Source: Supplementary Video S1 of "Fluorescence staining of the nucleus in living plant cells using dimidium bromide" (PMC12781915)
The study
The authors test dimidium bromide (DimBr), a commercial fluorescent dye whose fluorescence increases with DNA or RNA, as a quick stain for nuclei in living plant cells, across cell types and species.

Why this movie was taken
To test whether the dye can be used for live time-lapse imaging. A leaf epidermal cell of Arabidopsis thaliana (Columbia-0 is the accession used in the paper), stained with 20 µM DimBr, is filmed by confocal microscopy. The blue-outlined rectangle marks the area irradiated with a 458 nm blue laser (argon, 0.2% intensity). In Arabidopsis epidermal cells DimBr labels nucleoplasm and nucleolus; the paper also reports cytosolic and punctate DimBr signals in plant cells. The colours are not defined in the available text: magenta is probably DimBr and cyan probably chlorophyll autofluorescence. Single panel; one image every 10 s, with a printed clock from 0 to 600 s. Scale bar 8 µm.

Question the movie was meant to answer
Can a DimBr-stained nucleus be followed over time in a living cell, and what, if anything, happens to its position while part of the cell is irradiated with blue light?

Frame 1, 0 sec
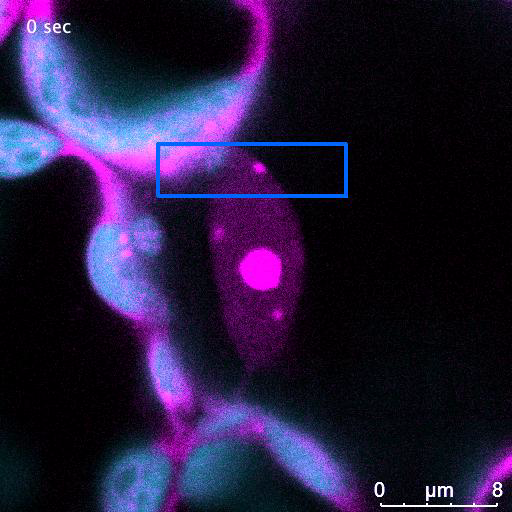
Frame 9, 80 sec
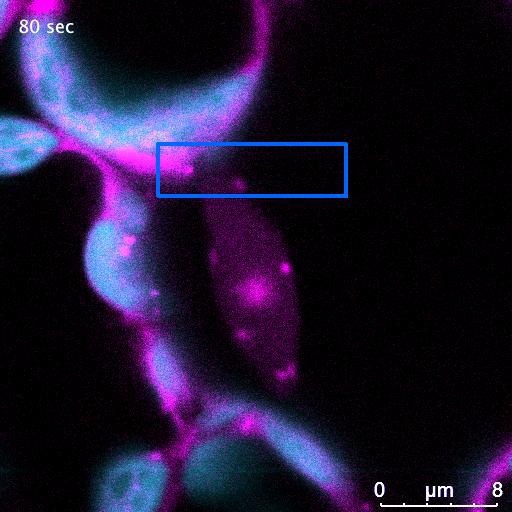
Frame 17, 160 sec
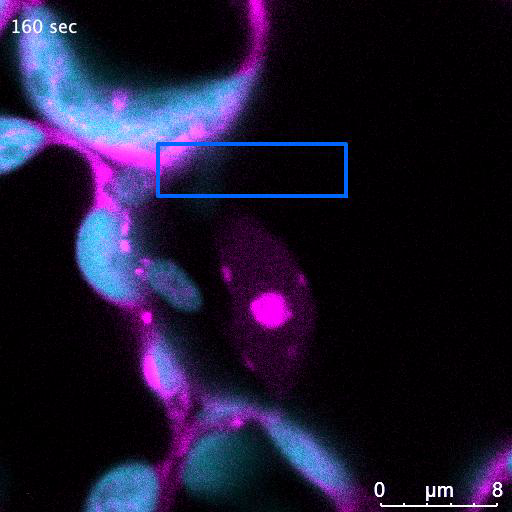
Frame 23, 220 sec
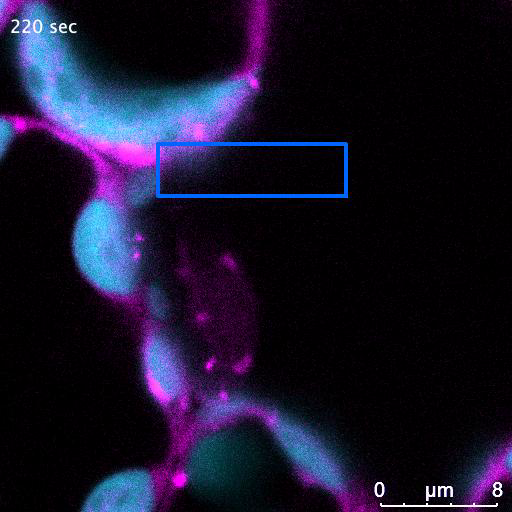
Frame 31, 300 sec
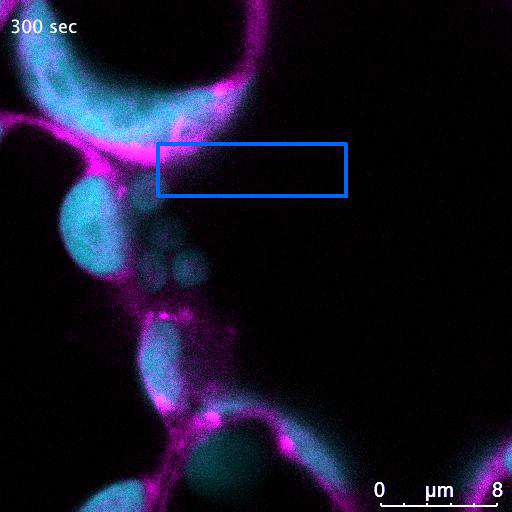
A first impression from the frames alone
The nucleus leaves the beam within about 2 min, pauses just outside it, then runs sideways along its border. Seen: the nuclear tip is inside the rectangle at 0 s, withdraws mostly after about 50 s, clears it by 90-110 s, and stays about 1 µm outside until about 170 s. It then moves about 4 µm toward the side margin while keeping close to the border. Known: blue light acting through phot2 and actin moves nuclei in Arabidopsis leaf cells, and partly irradiated pavement-cell nuclei can either avoid the light or move parallel to actin bundles (PMC4911103). Inference: stopping at the border and then changing direction suggests two motor episodes, either avoidance that switches off once the nucleus is dark followed by bundle-parallel transport, or two spontaneous runs. A dose boundary sensed by a single nucleus would be interesting, but there is no pre-light baseline and no dark control.

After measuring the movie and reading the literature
Nucleus leaves blue beam, lingers, then drifts sideways
In one leaf cell the nucleus pulls out of a blue-lit box in under two minutes, stays near its edge while moving in depth, comes back toward the edge, then moves sideways and away; whether light or the edge guides this was not tested.

What is missing comes first: one nucleus in one cell, no pre-light period, no mock rectangle, no actin marker. No cause can be tested here.

The nucleus of an Arabidopsis leaf epidermal cell begins with its upper tip in the box lit at 458 nm. For 50 s it only wobbles. It then withdraws: signal in the box reaches background by 100-110 s, and the nucleolus, in focus before and after, sits 2.9 µm farther from the beam at 160 s. The reference structures shift much less, so the exit is real. Part of the early tip loss coincides with a change in depth, as the nucleolus leaves focus at 90-140 s.

The pause needs rewording. From 120 to 180 s the tip stays roughly 1 µm outside (0.3-1.5 µm depending on threshold), but the nucleus goes out of focus and returns, so it is not at rest. The sideways run is robust: 4.2-4.4 µm at the right edge between 170 and 220 s at four thresholds. It begins, however, with the in-focus nucleolus moving 1.2 µm back toward the beam by 190 s, and the tip nears the border; the drawn line hides whether it touches. By 220 s it has left the border. The nucleus thus neither keeps a fixed distance nor follows the edge. Against this reading, it never measurably re-enters the box. A dimmer, less certain drift of about 3 µm rightward follows from 300 to 600 s.

The paper reports the exit as avoidance of the laser and outlines it at one-minute steps in Figure 5, which skip the 190 s approach. The pause and sideways run are not discussed. Imaging used 488 nm, so the nucleus outside the box was probably still receiving blue light; the idea that it stopped because it became dark is weakened by inference, not by a test.

Earlier microbeam work, opened here, described both avoidance and movement parallel to actin bundles in partly irradiated pavement cells. These modes, with spontaneous motion, suffice. Towing by a plastid is not excluded: a pale plastid beside the nucleus appears separated by a gap but shifts left at the same time at 190-220 s, and its identity could not be followed.

Conclusion: events confirmed with corrections; border sensing or two successive motors cannot be decided, and the approach at 190 s counts against a dose-border stop. Many nuclei tracked in 3D with non-blue imaging and mock rectangles would settle it.

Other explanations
1) Spontaneous runs unrelated to the rectangle, about 33%. For: wobble before 50 s, approach to the beam at 170-190 s, z excursions, drift long after exit. Against: the first large run points away from the beam and no measurable re-entry follows. One nucleus cannot decide.
2) Avoidance that switches off at a border dose, then bundle-parallel transport (first reader), about 10%. For: tip just outside the border for about 60 s, no re-entry. Against: motion in depth during the pause, approach at 190 s, departure by 220 s, likely 488 nm exposure everywhere, no actin marker.
3) Focus, tilt or stage artefact alone, about 2%. For: nucleolus out of focus at 90-140 s. Against: nucleolus in focus at 50 s and 160 s differs by 2.9 µm; reference drift is far smaller.
Plastid towing: not excluded. A pale plastid lies left of the nucleus from about 110 s, seemingly separated by a gap. Its identity is not continuous: two objects at 160-180 s, one moving right toward the nucleus, then one moving left from x 175 to 160 at 190-220 s while the nucleus moves left. That last leftward co-movement goes against dismissing towing. A pale plastid at the box's left corner until about 480 s (a check panels) and the big left chloroplast moving up beside the box (y 261 to 193) do not visibly avoid it, but may belong to other cells or depths.

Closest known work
PMC12781915 (opened; source): same movie, reports the exit as avoidance; not the pause, approach or sideways run.
PMC4911103 (opened; first part and passages): nearest. Partly irradiated Arabidopsis pavement-cell nuclei either avoid blue light (phot2, plastid cp-actin; about 40% of wild type) or move parallel to actin bundles (photosynthesis-dependent, plastid-independent); about 80% moved. Same: Arabidopsis leaf epidermis, partial blue light, nuclei moving away or along. Differs: many nuclei, actin label, mutants, side of the long axis irradiated. Left as new: only a minute-scale order of movements in one nucleus, with no mechanism. Higa et al. 2014, the original it cites, was not read.
PMC4587439: not in the open collection. PMC4853393 and PMC10321007: search hits only, not opened. My eight searches returned no report of nuclei stopping at a beam border; that is a limited search.

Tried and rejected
First segmentation was cut by the rectangle's drawn line (false tip at y 199); line masked in a check, occupancy used as independent check. Segmented gap before 100 s is capped by the window and merged with guard-cell signal: not used. Drift with overlays replaced by overlay-free regions. A check top-edge values before about 280 s are contaminated: not used. Its nucleolus search picks spurious spots when defocused (for example 100-120 s): only in-focus positions used. Threshold test: sideways run is robust; tip gap is not exact (floor 0.27 µm from the mask). Plastid tracking failed to keep identity, so my earlier statement that the plastid moves a different way from the nucleus is withdrawn. Positive control for occupancy: visible nucleus at 0-60 s reads 14-30 against about 2.5 after exit.

